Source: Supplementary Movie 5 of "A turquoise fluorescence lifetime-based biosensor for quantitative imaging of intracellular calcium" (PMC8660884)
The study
The authors build a genetically encoded calcium sensor, Tq-Ca-FLITS, whose fluorescence lifetime depends on calcium, and use lifetime imaging to estimate calcium concentrations in cultured cells and organoids.

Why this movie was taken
It tries the sensor in a multicellular, three-dimensional sample. A living human small intestinal (ileum) organoid, differentiated towards hormone-producing enteroendocrine cells, expresses the sensor in its nuclei so that individual cells can be told apart. GPBAR-A (10 μg/ml), an agonist of the receptor GPBAR1, which is expressed mainly by the L-cell subtype, is added at 25 s. Left panel: sensor fluorescence intensity (grey). Right panel: calcium concentration calculated from lifetime, in false colour from dark purple (low) through green to yellow (0.2 µM, top of the scale). Widefield lifetime microscope, so out-of-focus light is present. Lifetime stacks were taken about every 10 s; the printed clock (min:s) runs from 00:00 to 06:13. Scale bar 30 µm.

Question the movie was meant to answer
What does calcium do in individual nuclei of the organoid before and after the agonist is added, and do cells differ from one another?

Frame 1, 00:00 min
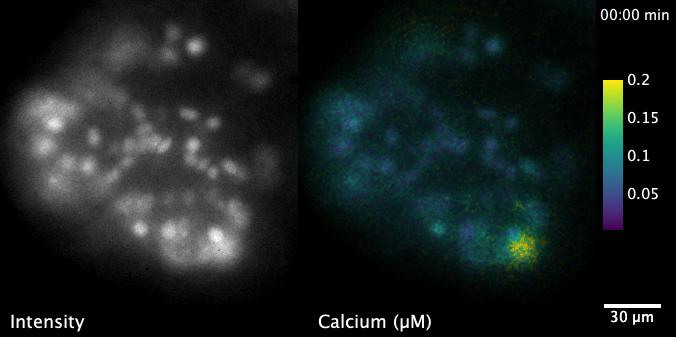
This human ileal organoid is a closed epithelium whose cells have been steered towards enteroendocrine fates, the gut's scattered hormone secretors. These cells are electrically excitable, and calcium entering the cytosol triggers granule release. Calcium also passes through nuclear pores, so the nuclear Tq-Ca-FLITS sensor should follow cytosolic calcium with little delay while giving each cell a separate readout. The coming agonist targets GPBAR1, a Gs-coupled bile acid receptor. In mouse ileal L cells, GPBAR-A raised cAMP, enlarged L-type calcium current and increased GLP-1 secretion, yet gave no clear calcium rise on its own (PMC5784317). It may therefore amplify firing in already excitable cells more than start it. The test is whether only some cells respond, as expected if the receptor is largely confined to L cells.

Before agonist, most nuclei rest at roughly 0.05–0.1 µM, a normal low level kept by pumps that extrude or store calcium. The cells are not uniform, though: one nucleus near the lower margin sits slightly higher, around 0.11 µM, and a blurred cell or small group at that margin reaches the top of the scale, beside a bright nucleus that stays low. That high calcium cannot be a drug response; it may be spontaneous firing or a stressed, leaky cell, and one frame cannot distinguish them. Out-of-focus light blends neighbouring cells, so modest differences need caution.

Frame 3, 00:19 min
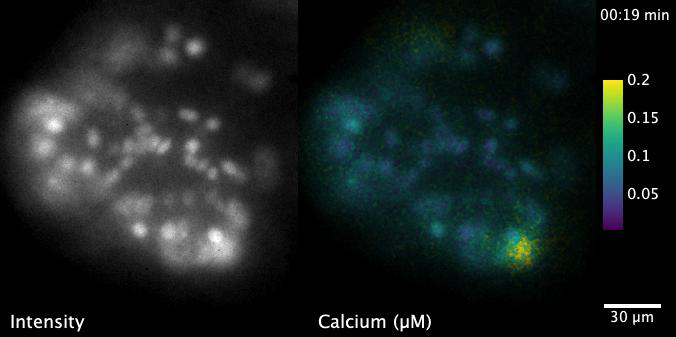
Individual cells are already signalling with calcium before the agonist is added. The nucleus near the lower margin, which I described as slightly raised, jumps to about 0.17 µM at 9 s and is back near 0.1 µM by 19 s, while its neighbours stay low. This is a spontaneous, single-cell pulse. Probably a burst of action potentials opened voltage-gated calcium channels, or stores released calcium briefly, and pumps then cleared it. With a stack only every 10 s, the true peak may be missed.

The high-calcium cell or group at the margin dips to roughly 0.16 µM as that nucleus peaks, then returns to the top of the scale. Opposite changes argue against a drift of the whole measurement. They make a steady leak less likely than repeated activity, though damage is not excluded. Most other nuclei hold their resting level, so a later pulse in either of these cells would not by itself show a GPBAR1 response.

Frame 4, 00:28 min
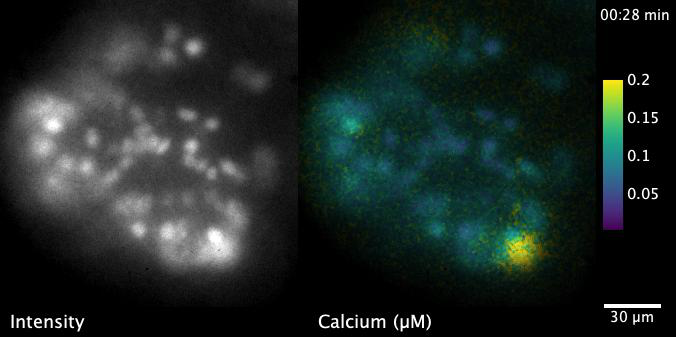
The organoid has now had agonist for about 3 s, and no cell shows a response that stands clear of the disturbance caused by the addition itself. Light rises at once across the whole field, in quiet nuclei and in the dim surroundings alike, and apparent calcium shifts up by about 0.01–0.02 µM nearly everywhere. Added liquid or the compound probably contributes light of its own, so a small rise or brightening in this stack says little about a cell's calcium.

The high-calcium cell or group at the lower margin has more of its area at the top of the scale. Because it was active before the addition, this is probably its own activity continuing, perhaps exaggerated by the added light: its brightening is no larger than that of a quiet nucleus near it. Saturation of the scale hides how far it rises. The bright nucleus beside it stays much lower.

A bright nucleus in the cluster on the opposite side goes from about 0.1 to 0.13 µM, slightly more than most, but it was already edging up before the drug. A GPBAR1 response would need the drug to reach the cells and cAMP to build up, so I would expect it later; this nucleus is only a candidate.

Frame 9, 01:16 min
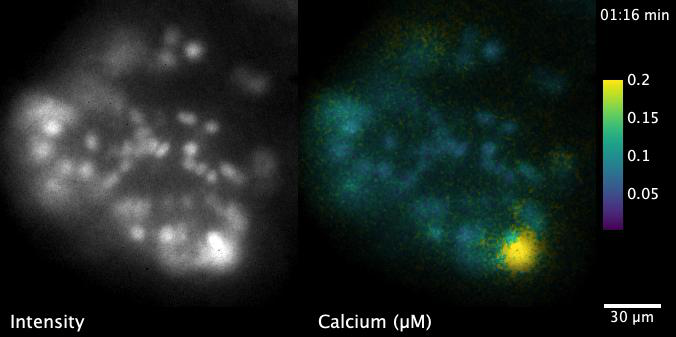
Calcium signalling stays confined to the cells that were already active before the agonist. The high-calcium cell or group at the lower margin becomes almost uniformly off-scale by 47 s and stays near there. Its sensor now brightens well beyond the general rise seen at the addition, while quiet nuclei hold level, so its calcium load really has deepened into a plateau. This could be GPBAR1 raising cAMP and strengthening calcium entry in a cell that was already firing, but it was high and fluctuating without the drug, so continued spontaneous activity or failing calcium extrusion fits too.

The nucleus that pulsed at 9 s pulses again at 47 s and 67 s, reaching about 0.15 µM and falling back within one stack each time. Such quick recovery means its pumps work. These pulses are no larger than the one before the drug, and the pre-drug record is too short to say whether it now fires more often.

Most other nuclei stay below about 0.1 µM, so there is no organoid-wide response. My candidate nucleus in the opposite cluster only fluctuates and ends near its starting level, which weakens the case for a drug response there.

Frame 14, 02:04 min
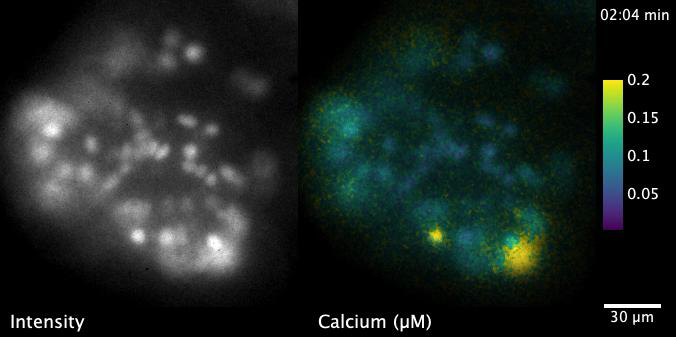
The cell that had only pulsed briefly now mounts its largest calcium rise so far, about 100 s after the agonist. Its nucleus rests near 0.1 µM until 95 s, climbs to about 0.14 µM by 114 s, then jumps to the top of the scale at 124 s. Its sensor also brightens, supporting real calcium binding. Earlier pulses, including the one before the drug, stayed below about 0.17 µM and came without this build-up. GPBAR1-driven cAMP could delay and strengthen a rise like this in an L cell that already fires: in human ileal L cells, GPBAR1 agonist let a given depolarization evoke more action potentials (PMC7342002). A chance larger spontaneous burst remains possible.

The high-calcium cell or group at the margin moves the opposite way: its sensor dims after 86 s and the edges of its off-scale area become patchy, although its core stays at the cap. What I called a plateau was therefore a long, partly reversible elevation, which weakens the case for failed extrusion. Most other nuclei stay below about 0.1 µM, so activity remains cell-specific.

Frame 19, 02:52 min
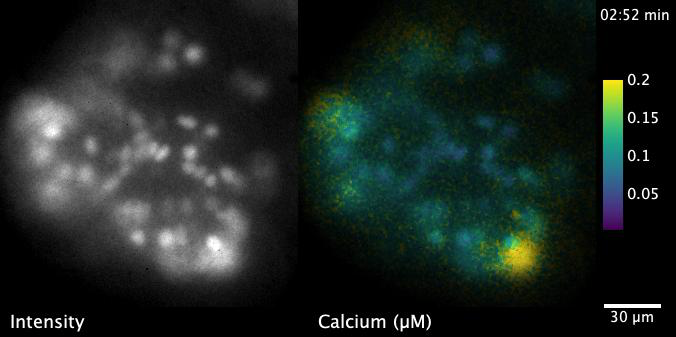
The large calcium rise proves to be a transient that the cell clears. Its nucleus falls from off-scale to about 0.16 µM within one stack, then to about 0.13 µM by 143 s and near its 0.1 µM baseline by 162 s, while its sensor dims in parallel. This slower tail, compared with its earlier one-stack pulses, fits pumps removing a larger load, perhaps with some continuing entry. A lasting GPBAR1-driven plateau is not what this cell shows; a single enhanced burst remains compatible with either drug or chance.

A different region is also creeping up: blurred cells on the outer, upper side of the opposite cluster have drifted from about 0.12 to 0.13–0.14 µM since the last stacks before the big burst, then step to about 0.15 µM at 162 s and hold there at 172 s. A lower patch in the same cluster flickers around 0.13 µM with brighter specks. This slow, staged onset differs from the sharp pulses elsewhere and makes the upper cells better candidates for a delayed response than my earlier nucleus there, though blur hides how many cells contribute. The high-calcium cell or group at the lower margin stays off-scale and becomes more uniform again, and most central nuclei remain low.

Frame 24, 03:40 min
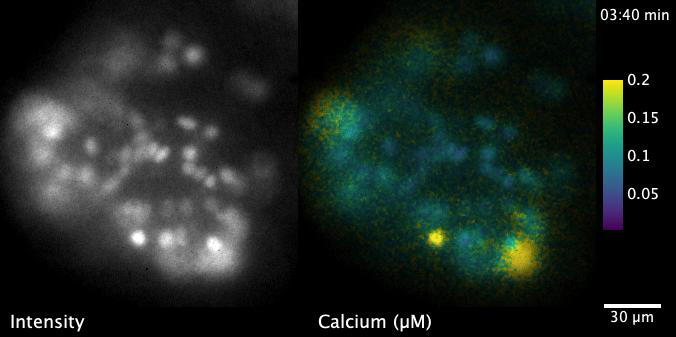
The repeatedly pulsing cell launches a second large calcium rise, and this one is sustained. Its nucleus sits near 0.11 µM until 191 s, jumps to roughly 0.17 µM at 201 s, holds there at 210 s, then reaches the top of the scale at 220 s as its sensor brightens. Before the drug its one recorded pulse was cleared within a stack; now calcium stays high across three. Entry or store release must therefore be outpacing its pumps, probably through prolonged or repeated firing. Two large rises about 95 s apart make a single chance burst less likely and are compatible with cAMP-enhanced excitability in an L cell, though the short baseline cannot exclude a slow intrinsic rhythm.

The blurred cells of the opposite cluster now part ways. The lower patch fades towards 0.12 µM, while the upper outer cells keep what they gained and edge to about 0.155–0.165 µM. Calcium there is being held at a raised set point, not pulsed, so a slow change in entry or clearance is more likely than single bursts. The high-calcium cell or group remains mostly off-scale, and the immediate neighbours of the pulsing cell stay low, arguing against a spreading calcium wave.

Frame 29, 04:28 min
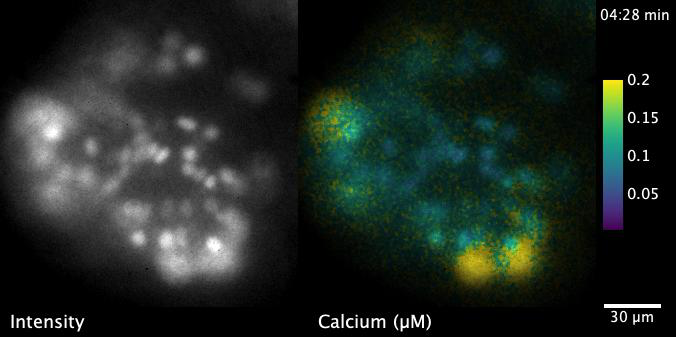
A previously quiet cell now joins the response. The blurred cell or group beside the long-active one sits near 0.13–0.14 µM to 249 s, when its sensor first brightens, turns patchily high at 258 s and is uniformly off-scale by 268 s. That is nearly four minutes after agonist, so a delayed GPBAR1–cAMP effect is possible, though slow drug access, a paracrine signal or chance firing could also explain it. It adjoins an active cell, but the sharp nuclei close by stay much lower, near 0.10–0.14 µM, which argues against indiscriminate spread.

The repeatedly pulsing cell stays at or near the top of the scale to 258 s, dipping partly at 239 s, which suggests merged bursts. Counted from its jump at 201 s, the whole rise has lasted about a minute. It then falls to about 0.13 µM within one stack, so its pumps still clear calcium quickly once entry or release stops.

The upper outer cells of the opposite cluster continue their slow climb to about 0.17 µM, and the bright nucleus at their inner edge, my early candidate, touches 0.15 µM at 258 s. Most central nuclei remain low.

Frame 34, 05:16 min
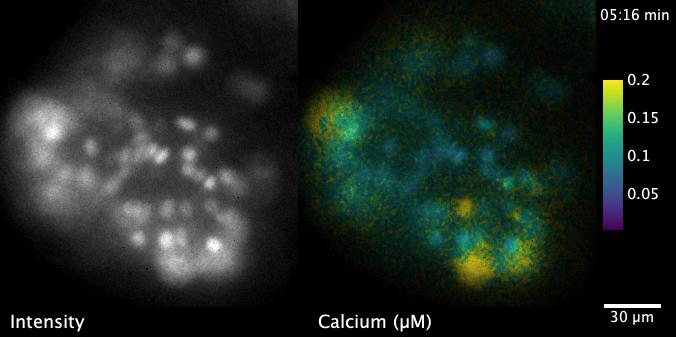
Another previously quiet cell is now recruited, and its rise is sustained. A dim but distinct nucleus inward of the marginal cells sits near 0.14 µM at 268 s, after no more than a one-stack flicker at 229 s. It turns patchily high at 277 s and stays near or at the top of the scale from 287 to 316 s, with its sensor brightening by about 40%. Nuclei beside it stay much lower, so this is not blur from the margin. Continued entry or store release must be balancing its pumps. Onset over four minutes after agonist could reflect GPBAR1–cAMP acting late in an L cell, but a paracrine signal or intrinsic activity remains possible.

The 277 s stack catches several cells together. As the inward nucleus starts, a blurred neighbour of the long-active group flares off-scale and largely recovers by 287 s, and the repeatedly pulsing cell gives a brief pulse, while last interval's recruit dips for that one stack and rebounds. Chance or a local signal could align them. L cells can release ATP that acts on neighbouring enterocytes (PMC6399286), though nothing here reports it. Their opposite directions and different durations argue against one shared calcium surge.

A small nucleus in the central row facing the margin also climbs gradually to about 0.14 µM, its sensor brightening while its row neighbours stay level. The long-active group becomes patchy and dims, and most central nuclei remain low.

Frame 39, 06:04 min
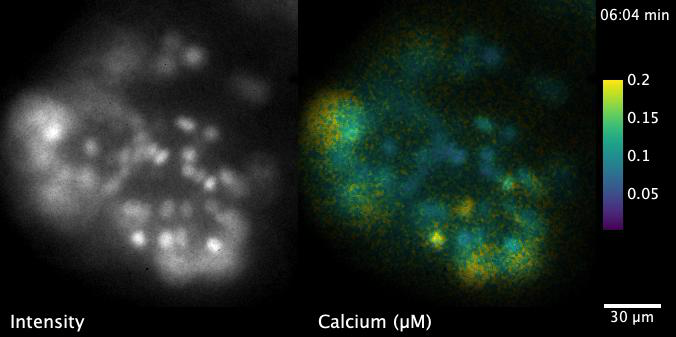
The repeatedly pulsing cell fires a third large calcium rise while several of its neighbours wind down. Its nucleus stays near 0.13 µM at 325–335 s as its sensor begins to brighten, jumps to about 0.18 µM at 344 s, reaches the top of the scale at 354 s and is already falling at 364 s. All three large rises follow the agonist and only a small pulse precedes it, which is compatible with cAMP-enhanced excitability in an L cell. The peaks are about 95 s and then 130 s apart, so this is irregular bursting rather than a strict clock, though the short baseline still limits the drug claim.

The marginal cell recruited at 268 s turns patchy from 335 s and its sensor keeps dimming, so its calcium is being cleared over tens of seconds. The long-active group beside it briefly climbs at 335 s, then falls. The inward nucleus weakens but remains raised. These staggered declines point to separate control in each cell.

Activity is meanwhile growing elsewhere. The lower, blurred part of the opposite cluster rises from about 0.13 to 0.15–0.16 µM at 344 s and stays raised, the upper outer cells there hold near 0.17 µM, and the small central-row nucleus remains near 0.13–0.15 µM. Most other central nuclei stay low.

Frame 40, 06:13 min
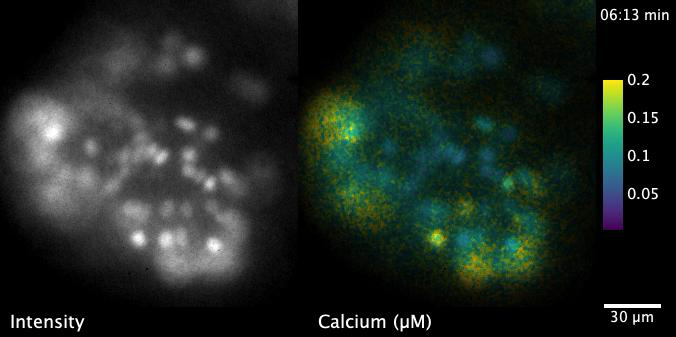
The repeatedly pulsing cell is still in its third large rise as the movie ends, with its nucleus easing only to about 0.17 µM and not yet back near 0.1 µM. Entry or store release is therefore probably still partly offsetting its pumps. The inward nucleus recruited late drops from near the top of the scale to a patchy, weaker signal, so its long elevation is clearing.

The opposite cluster moves the other way. Its upper outer cells reach about 0.18 µM, their highest level, and its lower part rises to 0.16–0.175 µM. The bright nucleus at the inner edge goes from about 0.14 µM to patches of 0.15–0.2 µM. One stack cannot show whether this last step holds, and blur from the raised outer cells may contribute. The small central-row nucleus keeps its 0.15 µM.

Taken together, the cells differ strongly: a few burst, others climb slowly or stay raised on their own schedules, and most central nuclei remain low. Larger rises and new recruits after agonist fit GPBAR1–cAMP action in a subset such as L cells, but activity before it, the short baseline and unidentified cell types leave that unproven.

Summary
The organoid's epithelial cells control calcium largely cell by cell. Entry or store release raises it, pumps clear it, and nuclear Tq-Ca-FLITS reports the balance. In endocrine cells, such rises are known to trigger hormone release. Before agonist, most nuclei rested near 0.05–0.1 µM, but one marginal cell or group already had patches at 0.2 µM and one nucleus pulsed at 9 s. The addition at 25 s brightened the whole field at once, so the stack at 28 s says little. The long-active group became almost uniformly off-scale by 47 s; its sensor dimmed after 86 s and its calcium declined late. The pulsing cell pulsed again at 47 and 67 s, then fired large rises peaking near 124, 220 and 354 s; the second lasted about a minute. Upper outer cells of the opposite cluster climbed slowly from about 0.1 to 0.18 µM, and its lower part rose after 344 s. Previously quiet cells joined later: a marginal cell or group by 268 s, an inward nucleus by 287 s, and more weakly a small central-row nucleus. The first two were weakening by 06:13, while most central nuclei stayed low.

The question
Cells clearly differ. Before agonist (00:00–00:19), most nuclei hold low calcium, while one cell or group is high and another nucleus pulses once. Afterwards, that nucleus produces larger, repeated rises (02:04, 03:40, 05:54–06:13), other cells become active late (02:52, 04:28, 05:16), and most central nuclei remain below or near 0.1 µM. The movie therefore answers heterogeneity clearly but the drug effect only partly. A delayed response in a subset could reflect GPBAR1–cAMP signalling in L cells. In mouse ileal L cells, however, GPBAR-A strengthened L-type current and firing without a clear calcium rise on its own (PMC5784317), so amplified ongoing activity is easier to support than a direct calcium response. The baseline is only 25 s, some cells were active beforehand, there is no vehicle control, and no marker identifies L cells. Blur and the capped scale also limit cell counts and peak values.

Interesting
First, the repeatedly active cell peaks about 95 and then 130 s apart, with small pulses between. It may alternate electrical bursts with recovery, perhaps tuned by cAMP. The repetition is certain; the mechanism is a guess. Longer baselines, faster imaging, calcium-channel blockers and a cAMP sensor would test it.

Second, cells near the long-active group join more than three minutes after agonist, while nuclei between them stay lower. At 277 s three of them rise in the same stack as a fourth dips. This could reflect paracrine recruitment, for example by ATP, which L cells can release (PMC6399286), or slow drug access or coincidence. Confidence in the late onset is high, in communication low. Purinergic or hormone-receptor blockers, gap-junction inhibition and vehicle addition would help separate these.

Third, two kinds of behaviour coexist: sharp bursts in the lower-margin cells, and a slow climb over minutes in the outer cells of the opposite cluster. The slow climb may be a shifted balance of entry and clearance, averaged over several blurred cells, or a gradual drug effect. The climb is clear; its cause is not. The long-active group's late fall is unlikely to be simple inhibition by its newly active neighbours, because its sensor began dimming nearly three minutes before they joined. Repeated organoids, vehicle controls and confocal imaging with subtype markers would test both.

